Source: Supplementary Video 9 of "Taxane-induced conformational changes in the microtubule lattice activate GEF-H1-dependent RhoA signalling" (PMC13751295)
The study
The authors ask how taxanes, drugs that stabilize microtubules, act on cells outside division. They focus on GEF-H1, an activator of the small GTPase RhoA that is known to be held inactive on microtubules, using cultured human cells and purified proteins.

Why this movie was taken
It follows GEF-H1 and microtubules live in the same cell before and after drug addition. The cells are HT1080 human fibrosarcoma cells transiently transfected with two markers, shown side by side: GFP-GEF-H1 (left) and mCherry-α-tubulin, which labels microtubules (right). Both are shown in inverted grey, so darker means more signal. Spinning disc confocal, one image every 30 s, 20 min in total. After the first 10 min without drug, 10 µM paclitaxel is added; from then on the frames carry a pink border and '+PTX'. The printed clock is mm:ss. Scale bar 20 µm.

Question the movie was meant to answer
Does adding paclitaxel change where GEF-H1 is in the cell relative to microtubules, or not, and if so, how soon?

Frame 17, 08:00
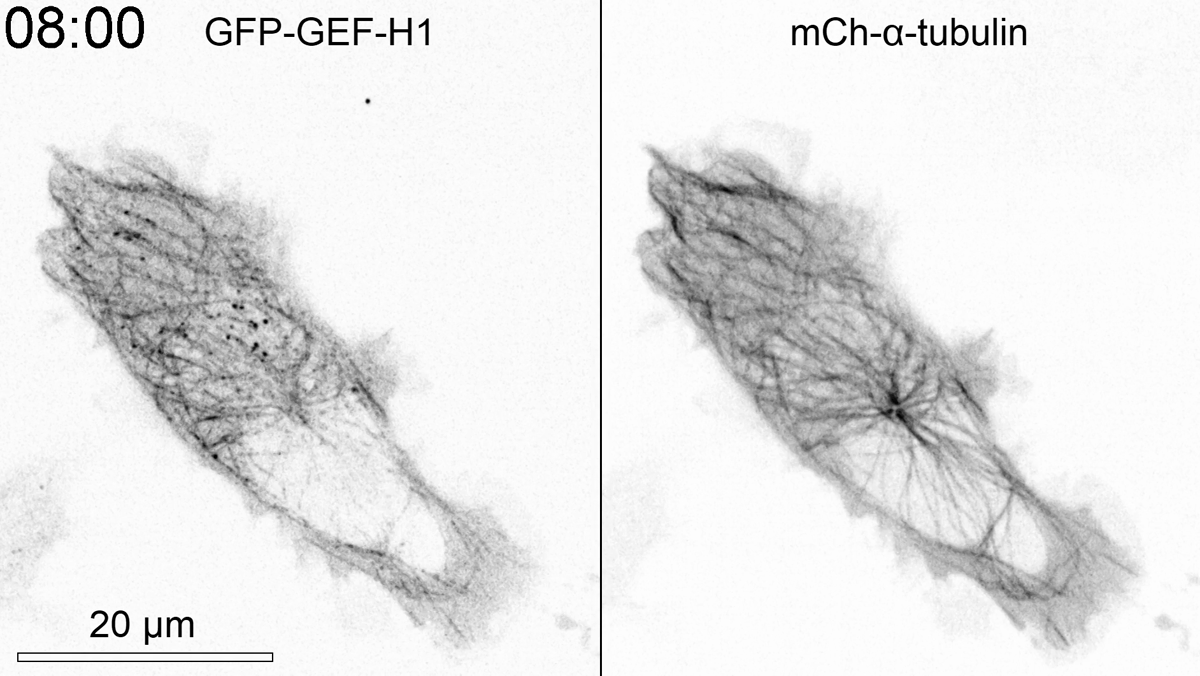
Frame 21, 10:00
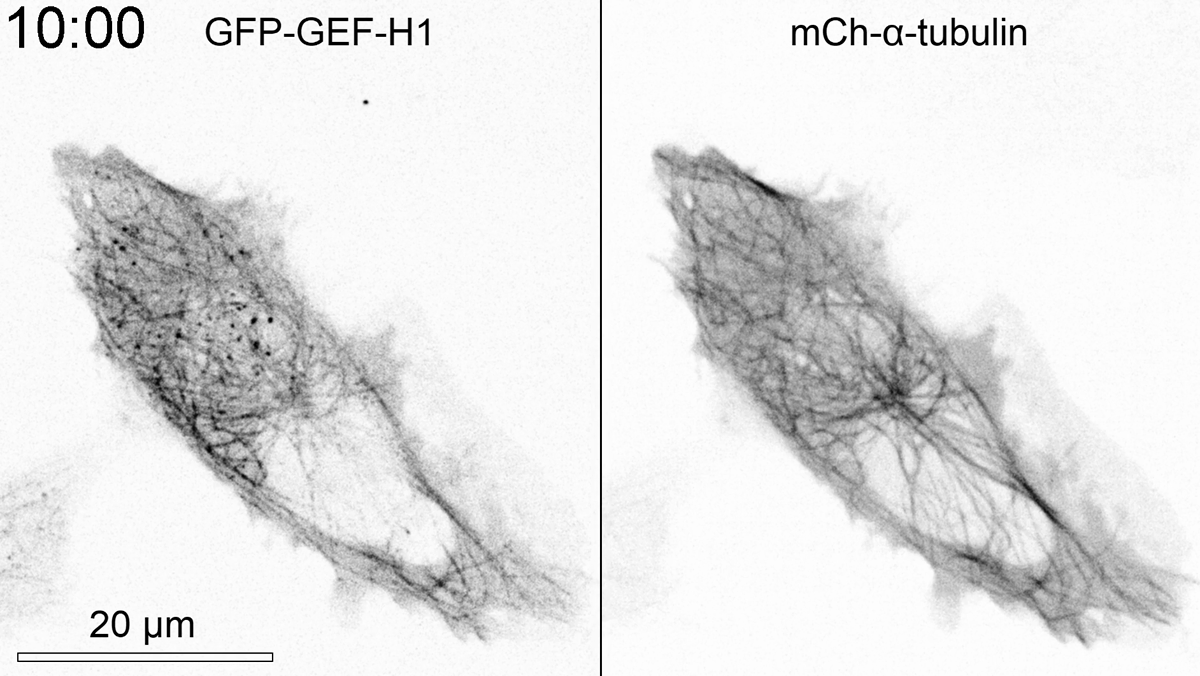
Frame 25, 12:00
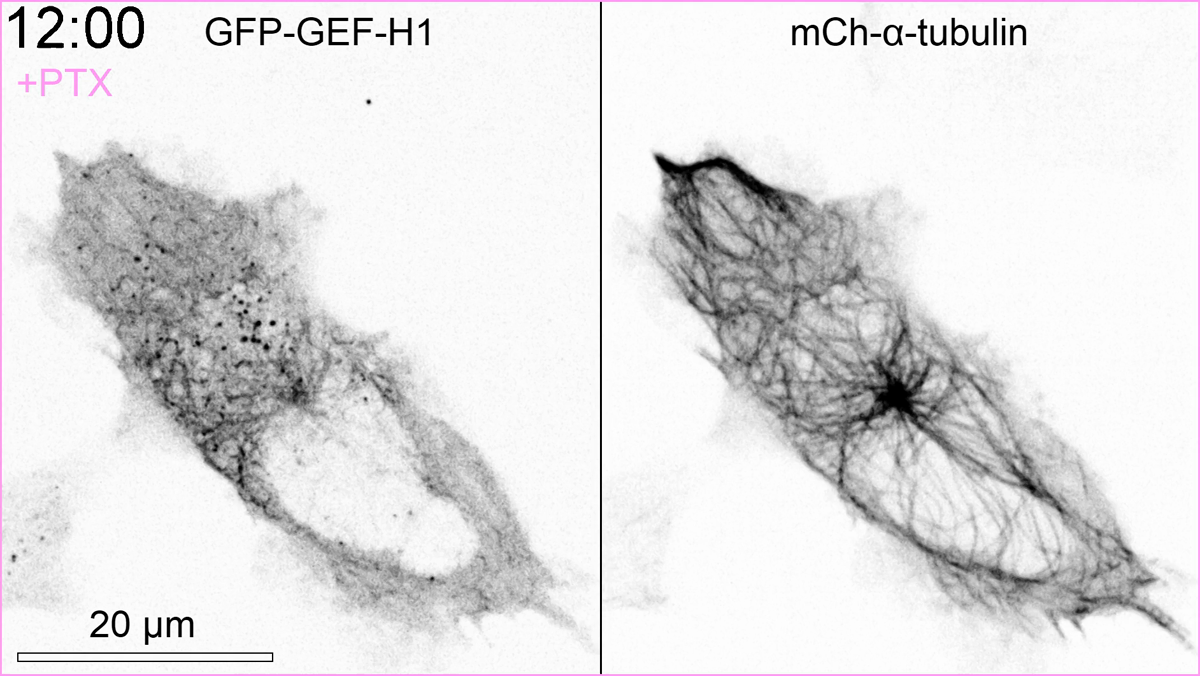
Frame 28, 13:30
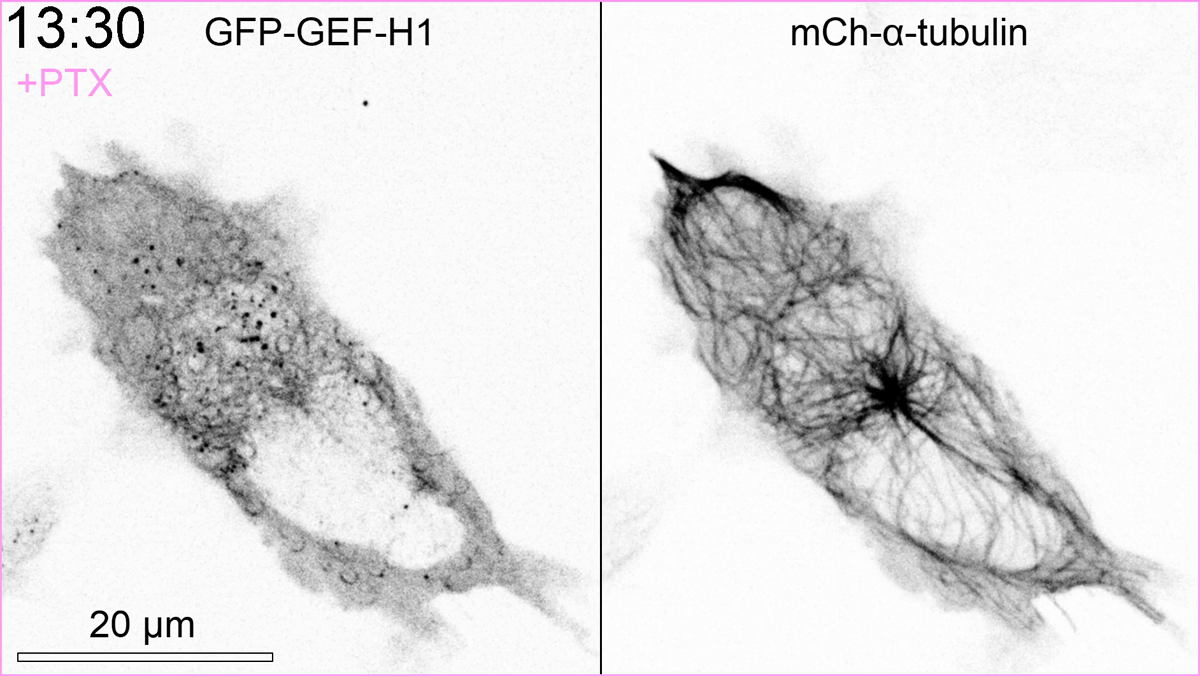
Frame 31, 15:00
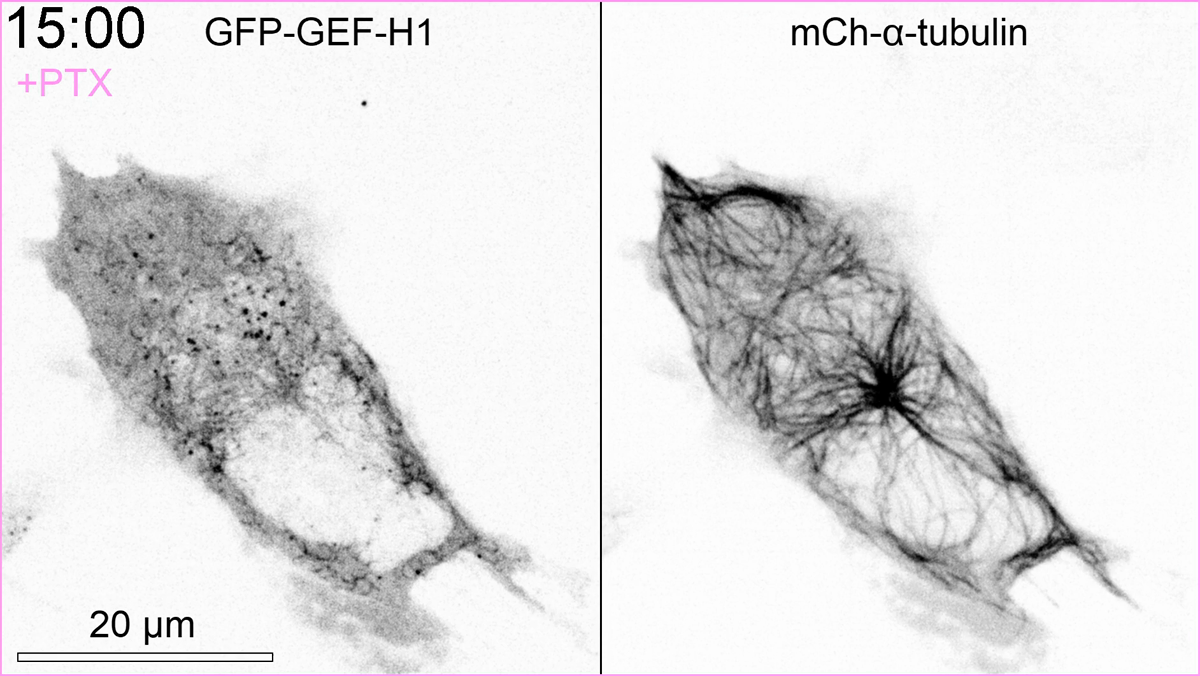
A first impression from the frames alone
GEF-H1 release has a fast phase at the cell ends and a slow phase beside the nucleus. Seen: by 10:30 filaments at both ends have largely lost GEF-H1, while the network beside the nucleus keeps recognizable GEF-H1 filaments to about 12:00-12:30 and breaks into patches by 13:30, although tubulin filaments stay continuous. Inference: a small drug should spread through a cell in seconds, so the difference more likely reflects two microtubule classes, slower drug access to the lumen in a crowded region, or slower exchange of GEF-H1 there.

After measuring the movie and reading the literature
Paclitaxel strips GEF-H1 less completely near the nucleus
In the one HT1080 cell filmed with paclitaxel, GEF-H1 pattern drops early both near the nucleus and towards the cell ends and more of it stays near the nucleus, mixed with dots and rings that do not follow microtubules; the measurements show no separate slow release there, but are too coarse to exclude a modest one.

Two needed tests are missing: the inner/outer comparison was not run on the control cells, and the U2OS comparison was not limited to one cell. Everything below rests on 1 HT1080 cell and 1 U2OS field.

GEF-H1 sits on microtubules and activates RhoA when released. The first reader saw paclitaxel strip it quickly from both ends and slowly beside the nucleus, and suggested two microtubule classes, slow drug access or slow exchange.

The picture is there. At 10:30 both ends look diffuse, while the zone between nucleus, centrosome and left edge keeps lines, rings and dots to about 12:30. Tubulin stays continuous.

A slow phase is not shown. GFP texture explained by tubulin, relative to each region's baseline, falls in the inner half to 0.84 at 10:30 and 0.77 at 11:00, then stays near 0.78. The outer half falls to 0.74 and ends near 0.67 (p 0.064). At 10:30 they have made 0.71 and 0.78 of their own final drop, with wide intervals. The gradual tail lies at the upper-left end. In the reader's favour, remaining signal already declines with distance from the centrosome at 10:30 (rho -0.34, p 0.018). Against any zone effect, profiles across tubulin ridges give the lower-right end and the peri-nuclear zone the same value, 0.78, at 10:30, and pre-drug fluctuations between halves reach 0.07-0.09.

In U2OS, inner and outer halves drop together at 11:00, though the highest-contrast tiles had begun at 10:30. More remains inside (0.71 versus 0.59, p 0.020), but outer tiles include a brighter neighbouring cell. DMSO and discodermolide cells stay flat overall. Starting contrast does not explain the distance effect.

What remains near the nucleus is mixed: some lies on tubulin, much is dots, rings and arcs without a tubulin partner, and texture unrelated to tubulin does not fall there. Its identity and the cause of the difference are untested.

The paper reports release within a minute and says HT1080 rounding precluded quantification; its Discussion expects little GEF-H1 on stable perinuclear microtubules. A parallel paper reports near-instant release in U2OS, slower and less complete with K40R tubulin. Neither maps zones in the passages read; figure images were unavailable and review pages 5-25 unopened. Verdict: a real visual contrast, an unsupported slow phase, and a marginal difference in completeness.

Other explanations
1) Truly slower release near the nucleus (two microtubule classes, slow luminal access, slow exchange). For: eye impression, more remaining inside at frame 22. Against: plateau from frames 23-24, no inner lag in U2OS, gradual tail at the upper-left end. 30-s sampling in 1 cell cannot exclude modest differences. About 15%.
2) A GEF-H1 fraction bound to resistant inner microtubules, same timing, incomplete release. For: on-tubulin strands. Against: HT1080 p 0.064, U2OS field contains a neighbouring cell, plateau includes shared void and thickness structure. About 15%.
3) The slow zone only began brighter. Against: tiles with higher starting contrast lost more, and the distance effect persists beside starting contrast (-0.20 per SD [-0.29,-0.15] HT1080; -0.07 [-0.12,-0.03] U2OS). About 5% as sole cause.
4) Focus or movement at drug addition. Against: tubulin stays sharp and gains contrast. About 5%.

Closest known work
Nearest opened: PMC13559774 (passages only). Same: GFP-GEF-H1 leaves microtubules almost instantly after paclitaxel in U2OS, by TIRF; slower and less complete only from K40R microtubules. Differs: no comparison of zones in the passages read, and TIRF sees only the cell bottom. What is left as new: more residual GEF-H1 pattern near the nucleus, unproven as microtubule-bound. 
PMC13751295, source (opened): release within 1 min, avoidance of acetylated microtubules. 
PMC11471893 (opened; passages): compacted and expanded microtubules coexist in U2OS and Taxol expands all; argues against a Taxol-resistant class, no live GEF-H1 data. 
PMC10505170 (search abstract only): taxol expands some tubulin isotype lattices and not others in vitro.

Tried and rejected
Local correlation maps: dominated by shared voids. Raw Pearson r by zone: floor stays about 0.4-0.65 after drug, not usable as a bound fraction. Ridge profiles: specific but noisy, no reliable zone difference. Brighter start: rejected as sole cause by regression. Peer review text extraction failed, PDF is images. Literature searches on taxane access and perinuclear MAP release returned no zone-resolved release. Not run for lack of calls: inner/outer split of controls, single-cell U2OS split.

